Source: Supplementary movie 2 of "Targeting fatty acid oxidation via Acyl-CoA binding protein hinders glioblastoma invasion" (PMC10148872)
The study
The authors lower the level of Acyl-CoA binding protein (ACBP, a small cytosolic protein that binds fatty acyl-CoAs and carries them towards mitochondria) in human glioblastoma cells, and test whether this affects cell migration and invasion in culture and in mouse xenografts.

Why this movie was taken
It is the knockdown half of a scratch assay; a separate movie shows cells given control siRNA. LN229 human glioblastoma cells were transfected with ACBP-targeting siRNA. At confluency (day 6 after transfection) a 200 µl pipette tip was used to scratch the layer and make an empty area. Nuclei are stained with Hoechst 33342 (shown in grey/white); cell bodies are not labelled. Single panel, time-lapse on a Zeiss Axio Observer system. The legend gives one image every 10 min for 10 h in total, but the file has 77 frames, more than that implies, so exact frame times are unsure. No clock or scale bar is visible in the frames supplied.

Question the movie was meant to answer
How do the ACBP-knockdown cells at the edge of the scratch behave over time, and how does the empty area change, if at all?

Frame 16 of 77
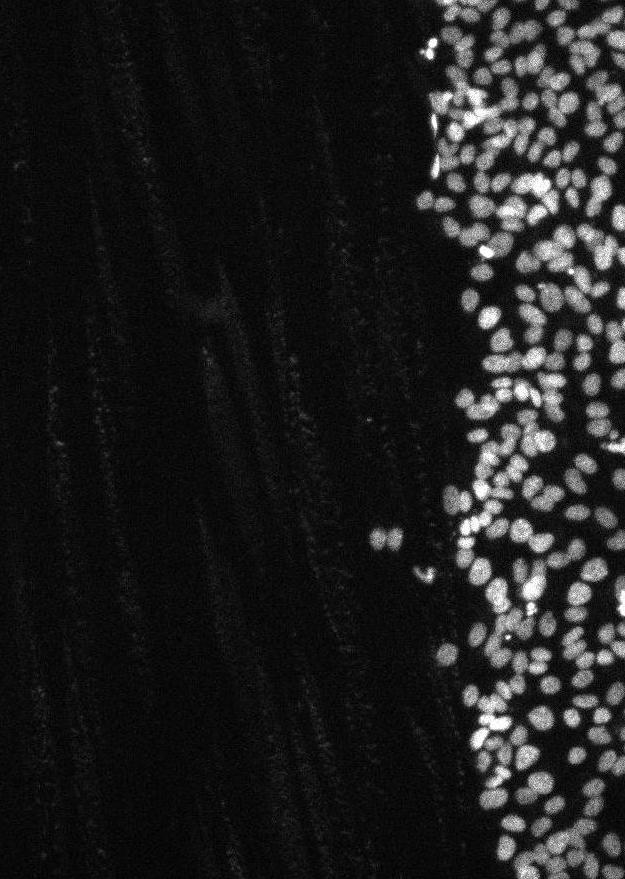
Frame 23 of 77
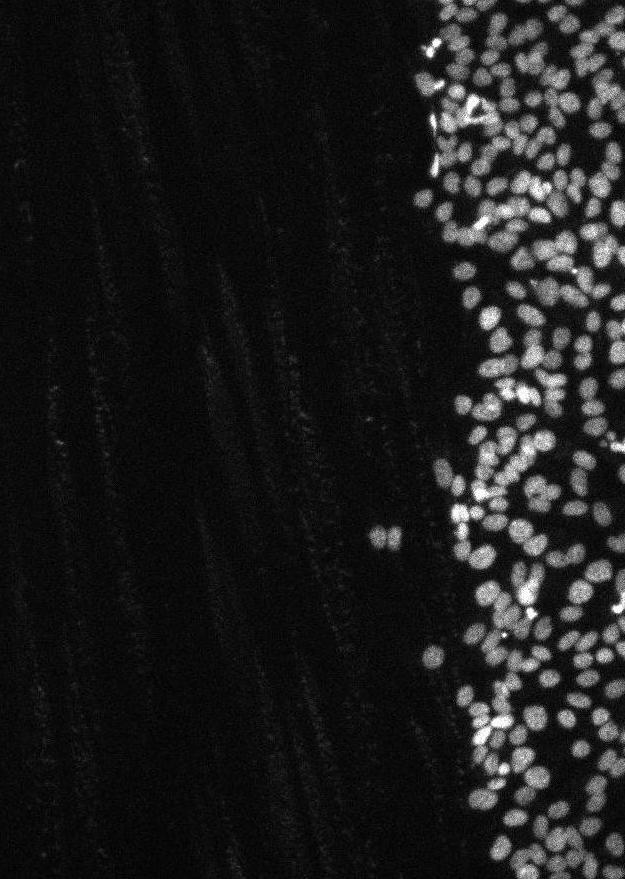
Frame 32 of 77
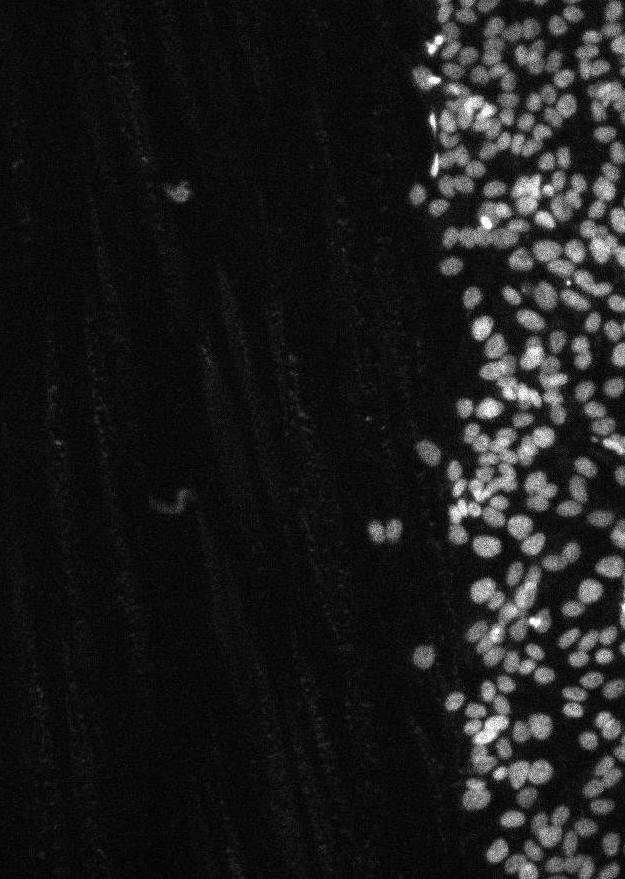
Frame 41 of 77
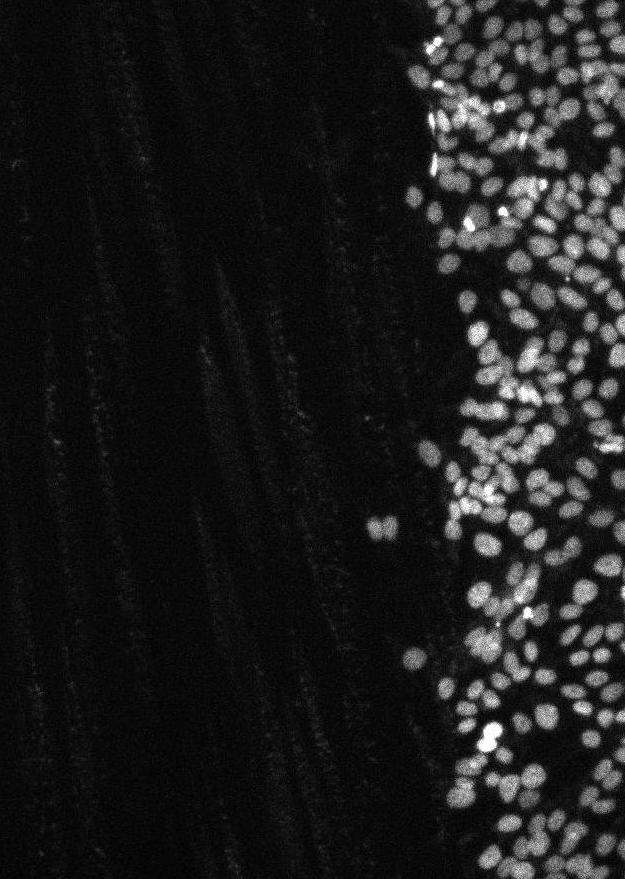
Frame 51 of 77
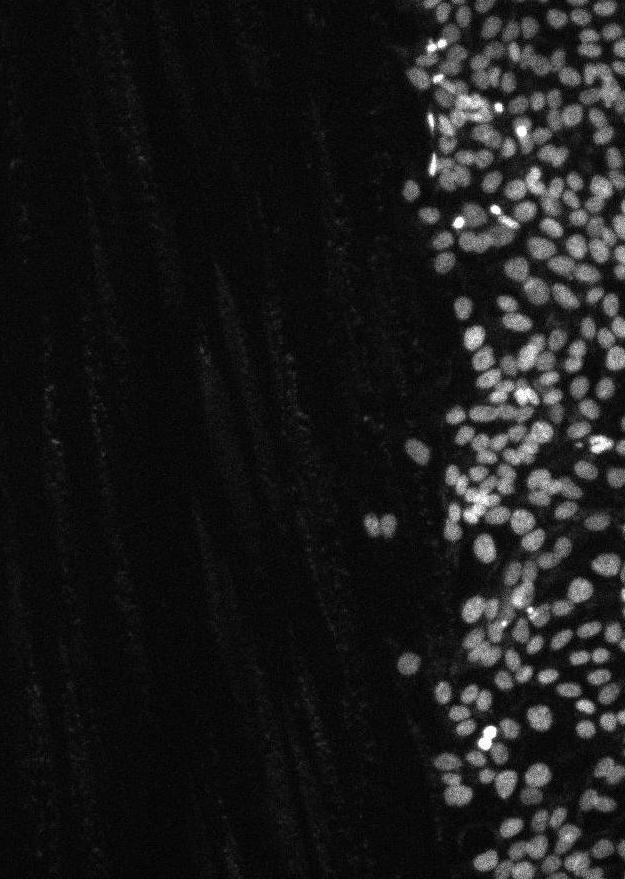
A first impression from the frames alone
A bar-shaped, intensely Hoechst-bright chromatin body turns in place for about 20 frames: possible stalled metaphase, then failed division or death. Seen: a bright oval nucleus rounds up near frame 11. By frame 14 it is a compact bright bar, which changes orientation repeatedly (near vertical at 18, horizontal at 22, steep at 24, horizontal at 27, oblique at 29-33) while staying near the same neighbours. From frame 33 a second compact body lies beside it. The two move apart slowly to frame 50 without decondensing, then the second is replaced by, or joined by, small pieces. Known: a condensed rod that rocks and rotates is typical of a metaphase plate, and normal metaphase usually lasts well under an hour or two. Inference: if this is a plate, the cell was held in mitosis for hours and then failed or died, so some late condensed bodies could arise from mitotic failure rather than direct interphase apoptosis. Hoechst and near-UV light, crowding or ACBP loss could each contribute. A pyknotic body tumbling passively is the main alternative, and the second body may be an unrelated dying neighbour. The notes do not describe this.

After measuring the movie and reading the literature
Tumbling bright bar is probably a dying nucleus
In one cell, a bright bar of DNA that looks like a stalled division is more likely the shrunken nucleus of a dying cell being moved by its neighbours, though no death marker was filmed.

What cannot be tested comes first. The film shows only Hoechst-stained nuclei, so no marker of death, mitosis or engulfment exists, and about a third of the body's core pixels are clipped, so its DNA content cannot be read. Everything below concerns one body in one movie.

The first reader saw a bright bar of DNA near the scratch edge turning in place and suggested a stalled metaphase followed by failed division. The bar is real. It rotates by a median of 20 degrees per frame over frames 13-51 and resembles a metaphase plate in frames 22-28. Three parts of the story fail.

First, the apparent rounding-up near frame 11 is mainly overlap. The body is distinct from about frame 3, slides over an ordinary nucleus and leaves it intact from frame 13. It was already under half a nucleus in area before frame 11, with some further compaction by frames 14-18; clipping limits the early measurement.

Second, it does not stay put. It travels 155 px in frames 13-51, jumps 21.7 px between frames 22 and 23, and outpaces the neighbour median in 29 of 38 steps, though the 95th percentile in only 15. It slides around a large nucleus in frames 36-51.

Third, the supposed daughter is a separate nucleus, visible by frame 30 and condensing over frames 30-36. The small pieces come from a third nucleus that fragments in frames 51-53.

Some results go against my reading. The area is roughly flat or slightly rising in frames 14-41 and clearly shrinks only later. Both flanks are clear in 9 of 39 frames, one occupied in 21 and both in 9, so the test for a rounded mitotic cell is mixed. I searched for divisions and found none convincing, but a simplified version of the search recovers only 22 of 40 synthetic divisions, so this is weak.

The control movie also holds one long-lived bright rod, nearly still. Persistent condensed bodies therefore do not require knockdown; the tumbling was seen only once, and groups cannot be compared with one movie each.

The best explanation is a pyknotic nucleus moved, perhaps engulfed, by neighbours (about 75%). Stalled metaphase is less likely (about 12%). The source paper does not describe the event; its figures show reduced proliferation. Gathering of condensed dead cells after a scratch is already known in brain cultures (PMC3312890). The finding is ordinary.

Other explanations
1. Stalled metaphase in the film, then failed division or death: about 12%. For: plate-like bar in frames 22-28, reorientation, stable area in frames 14-41, both flanks clear in 9 of 39 frames, DNA content not bounded above, and light can prolong mitosis (PMC10620154). Against: compact before frame 11; jump and long path; at least one flank occupied at 8-12 px in 30 of 39 frames (nuclei could overlap in projection, so this is not decisive); the proposed daughter and pieces trace to other nuclei.
2. Arrest before frame 1, with the bar being the later corpse: about 6%. Not testable from this film.
3. Scratch debris or a detached nucleus settled on the layer: about 6%. For: free movement and a nearby scratch edge. Against: stays with the layer for about 57 frames.
4. Imaging artefact (drift, splice, hot pixels): under 1%; neighbours are stable and the body moves independently.
Cause of damage is a separate, untested question: scratch, Hoechst with near-UV light, crowding and knockdown cannot be separated. The control culture itself breaks up after about frame 61.

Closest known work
Nearest: PMC3312890 (opened). In scratch-injured brain cultures, astrocytes gather and engulf dead cells with highly condensed nuclei, shown by time-lapse, TUNEL and electron microscopy. Same: scratch, condensed nuclei gathered and moved by neighbours. Different: mouse neural-stem-cell-derived cultures and proven engulfment; here LN229 and engulfment only inferred. Left as new: nothing beyond one unproven example in another cell type.
PMC10620154 (opened): strong 488 nm light prolongs mitosis in RPE1 cells; makes the rival possible in principle, with different dye, wavelength and cell.
PMC11468280 (opened): Hoechst at 57 nM represses proliferation and at 1.8 µM raises death after 36 h in ARPE-19 cells; no tumbling body.
PMC8184882 (search result only): Hoechst detection of nuclear condensation and fragmentation.
PMC3492190 (search result only): drug-induced mitotic arrest and cohesion fatigue.
PMC10148872 (source paper, opened): silent on the event.

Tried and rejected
DNA content by integrated intensity: not usable, 31-40% of core pixels clipped and nuclei overlap.
Clearance around the bar as a test of cell rounding: mixed, not decisive (both flanks clear 9, one occupied 21, both occupied 9 of 39 frames).
Steady shrinkage: withdrawn; at a fixed level above normal nuclei the area is roughly flat or slightly rising in frames 14-41 and falls late.
Division search in both movies: 7 knockdown and 15 control hits before merging; the displayed crops showed no convincing division. Tested on synthetic divisions in dark gaps of the knockdown movie, a simplified version of the same segmentation and pairing rule (without the tracking step) found 22 of 40, so true divisions could be missed and absence of mitosis is not shown.
Bright-object counts per frame: contaminated by clipping and overlap, not used to compare groups.
Tracking: the first seed failed; the frame-23 position was mis-tracked in a check and replaced. The second-body track is valid only from about frame 30 and flips to a neighbour in frames 39-43. Early outlines include underlying nucleus.

